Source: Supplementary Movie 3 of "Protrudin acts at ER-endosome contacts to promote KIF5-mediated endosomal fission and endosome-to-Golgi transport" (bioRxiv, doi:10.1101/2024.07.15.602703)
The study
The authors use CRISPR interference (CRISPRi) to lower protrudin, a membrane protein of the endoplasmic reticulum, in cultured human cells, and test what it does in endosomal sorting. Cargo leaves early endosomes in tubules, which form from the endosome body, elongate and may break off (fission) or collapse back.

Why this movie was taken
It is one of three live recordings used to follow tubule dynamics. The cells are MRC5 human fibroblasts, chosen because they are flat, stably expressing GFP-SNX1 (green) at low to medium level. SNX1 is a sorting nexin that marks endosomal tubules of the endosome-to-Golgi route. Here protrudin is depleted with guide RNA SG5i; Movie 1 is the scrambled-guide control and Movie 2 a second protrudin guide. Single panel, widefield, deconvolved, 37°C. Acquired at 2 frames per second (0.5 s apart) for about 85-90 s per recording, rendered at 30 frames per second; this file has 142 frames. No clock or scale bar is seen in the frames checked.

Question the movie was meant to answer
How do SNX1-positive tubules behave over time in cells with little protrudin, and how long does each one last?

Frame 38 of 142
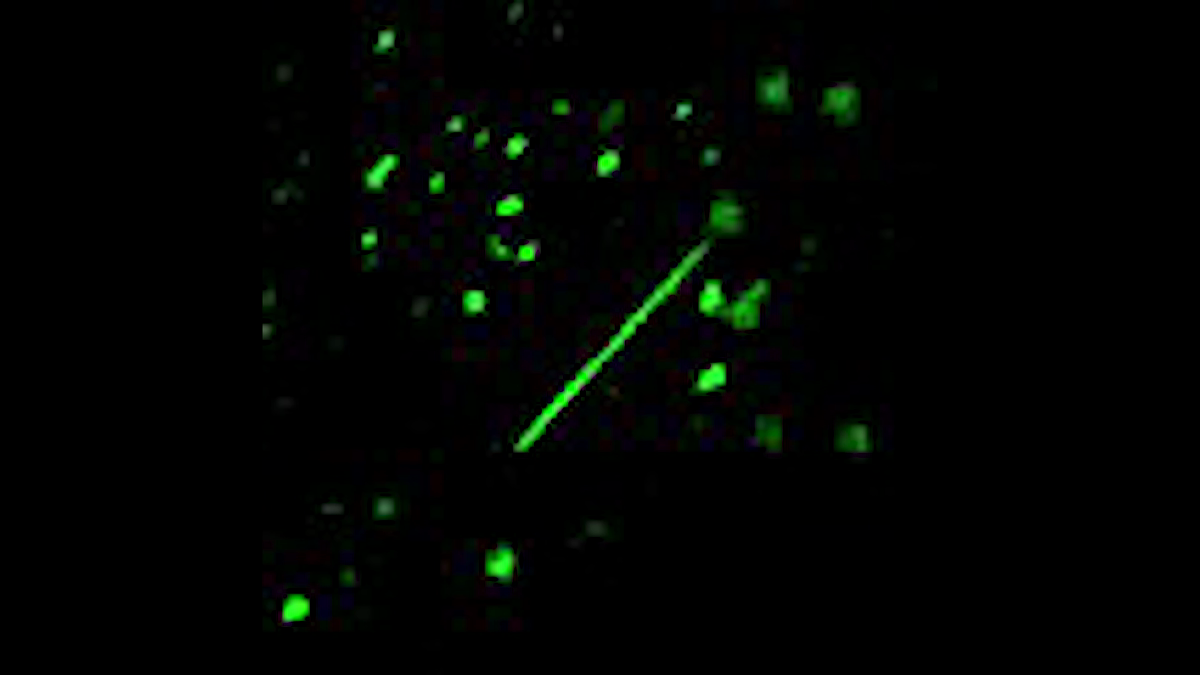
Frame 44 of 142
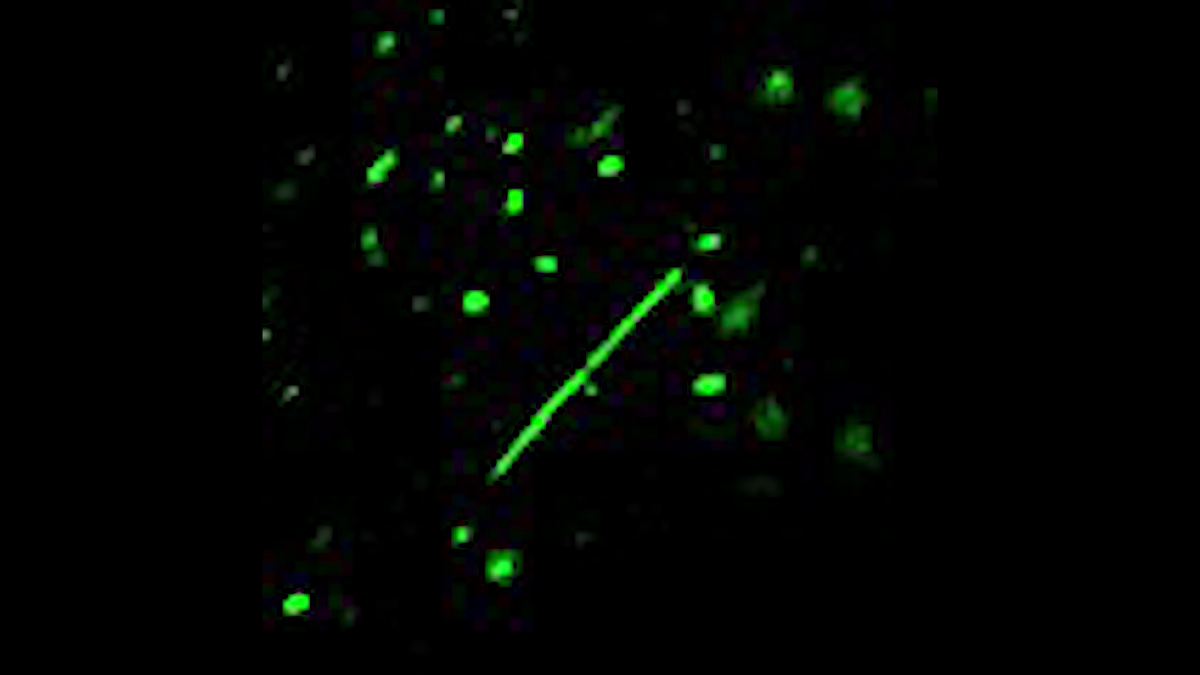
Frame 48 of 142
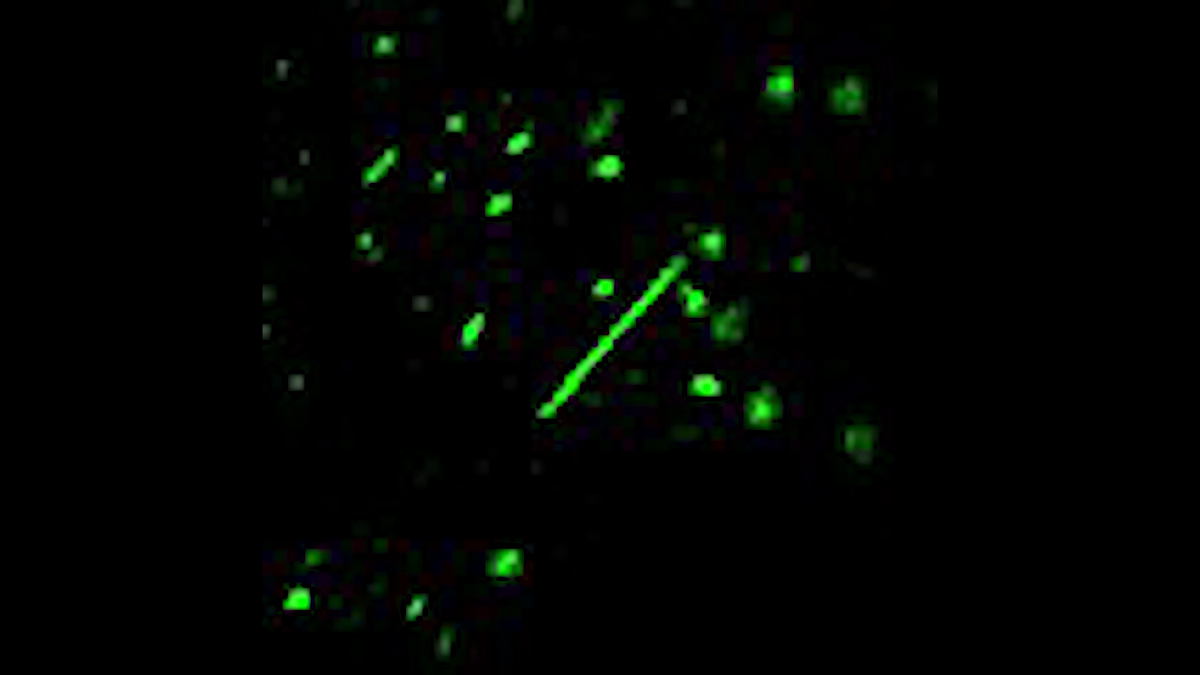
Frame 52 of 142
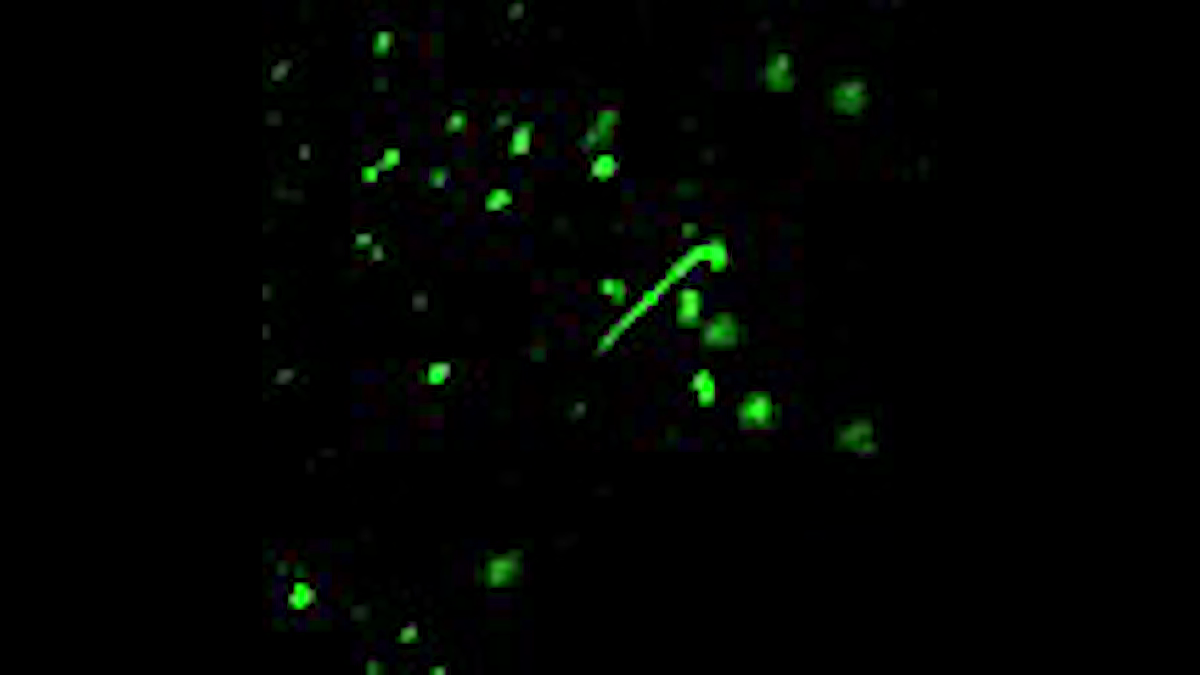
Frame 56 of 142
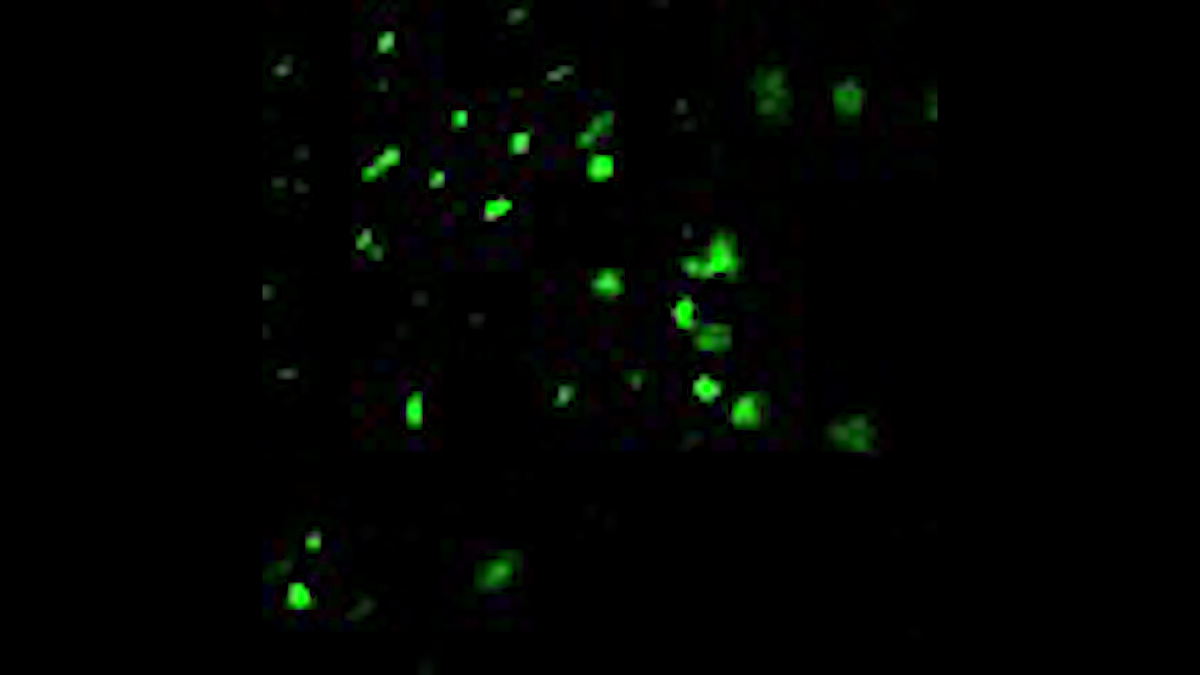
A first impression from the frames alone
The tubule retracts in bursts separated by near-pauses. Seen: after its longest point near frames 44-45 the tubule loses about a quarter abruptly by 48, moves little to 49, loses another large part by 52, hardly changes from 52 to 53, and is a short lobe by 56. Established: a tether freed from its pull should retract smoothly, slowing only as tension or drag changes. Inference: bursts and pauses suggest several grip points along the shaft (motors, microtubule or ER contacts) that let go one after another. If protrudin supports ER-endosome contacts, the remaining ones could act as pins. The first loss could instead be a break.

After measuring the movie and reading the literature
Stretched endosome tubules snap back in steps
In two recordings of cells with little protrudin, both long endosome tubules that were seen to shorten did so in two sudden losses of about a micrometre or more, separated by holds or regrowth; what held them in between is unknown.

The cause of what follows cannot be tested here: no motor, microtubule or ER label accompanies a long tubule, and the control movie has none. What can be tested is the movement.

Early endosomes send out tubules that motors pull along microtubules. A tubule that is not cut may collapse back. The first reader saw bursts in one collapse.

The bursts are there. The free end loses 82 px in one interval (46->47), holds, moves 16 px, loses 56 px in one interval (49->50), then creeps until the final collapse by 55. Tracking scatter is 3.5 px, while a single exponential misses by 14.5 px rms. With a scale inferred from Fig. 2D, the losses are about 1.6 and 1.1 um, roughly ten times faster than growth.

The pattern repeats in the one other long tubule, in Movie 2. It loses 66 px over two intervals (55 in one), regrows 40 px, loses 65 px over two intervals, holds about eight frames, and breaks at its base. So 2 of 2 shortening tubules do it, and 1 of 2 clearly regrows. Both cells are protrudin-depleted.

Some measurements go against a simple account. The field changes more than usual at 46->47, so a lost frame may enlarge that step. Fig. 2D time labels match 65 frames for 40 s, not 80, so frames may be missing in the file; they are not concentrated in the retraction, but speeds are approximate. The endosome brightens at both Movie 2 losses, but in the main movie only at the second; the first rise is within ordinary variation. Tubule-plus-endosome signal falls at all four losses, perhaps through clipped display. Small objects lie beyond the main tubule's tip at frames 47 and 49; the one at 47 is far too small for the lost length, but a tip piece leaving could trigger recoil.

My best reading, about 55%, is that a tube under tension loses a grip, recoils to another and may be pulled out again. Regrowth needs an active pull, and the paper shows that tubules elongated by protrudin loss need dynein and dynamic microtubules. That the grips are motors is inference. Passive pins remain possible, although only 1 of 5 holds lies near a growth pause. The suggested link to ER contacts or protrudin is untested.

The paper shows this tubule (Fig. 2D) and counts collapse as failed fission; the passages read give no retraction kinetics. I opened no other paper, so 'a new case of a known kind' rests on abstracts and general knowledge.

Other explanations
1) Passive pins (ER contacts, microtubule crossings or bends) without a motor role, about 20%. For: before the first Movie 2 loss the distal tip lies beyond a bend and the tubule is straight afterwards; the second Movie 2 hold (53 px) lies near an elongation pause (45-52 px, frames 47-52). Against: the other Movie 2 hold (28 px) and the three main-movie holds (82-98, 154-157, 173-178 px) match no clear growth pause; regrowth needs more than a pin. ER role untestable.
2) Tip breakage, about 15% as the cause of steps in the main movie. For: a small object at the tip in 45 moves off by 46; a fragment lies beyond the tip in 47, and a faint spot just beyond it in 49, one frame before the second loss. Against: the corridor loses 137k of signal at 46->47 while the fragment holds 11k; no fragment at the Movie 2 losses. A small tip piece leaving with its motors could trigger recoil.
3) Missing frames, about 5% as the whole cause. They could enlarge 46->47 and bias all speeds; they cannot make holds or regrowth, and field correlation is ordinary in Movie 2 (0.926-0.940) and at 49->50.
4) Single smooth viscous recoil, about 5%: poor fit in the main movie; not fitted in Movie 2, where regrowth already excludes it.

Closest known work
Only the source preprint was opened; it is the nearest paper read. Same: same tubule, collapse recognised, motor tug-of-war. Left as new relative to it: the stepwise time course and regrowth before fission, in two tubules. No other paper was opened; these are leads from search abstracts. PMC5576516 (friction-driven scission): motor-pulled tubes build tension under a BAR scaffold; about scission, not recoil. PMC7090928: tubes pulled by dynamic microtubule tips in vitro. PMC11188082: opposing motor adaptors control lysosomal tubules. PMC4021352: motors give tension for fission of carriers. PMC5412567: ER contacts and spastin in tubule fission. From memory only: motor-pulled tubes in vitro that grow, stall and retract. So 'known kind' rests on abstracts and general knowledge, not on a paper read.

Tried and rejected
Repeated frames and field jumps: none. Missing frames: not excluded for the file as a whole or for one or two at 46->47; a block within 43-54 rejected by decorrelation. Release of the whole lost length as a carrier: fragment too small, though total signal is not conserved. Fixed pins common to growth and retraction: 1 of 5 holds, read from the tracks without statistics. Control comparison: no long tubule in Movie 1. A second main-movie tubule (frames 117-142), about 2 um by eye, was still extended at the end and was not tracked. My first draft overstated one Movie 2 number (67 px in one interval; it is 55 px, 66 px over two) and the main-movie brightening at the first step; both are corrected.

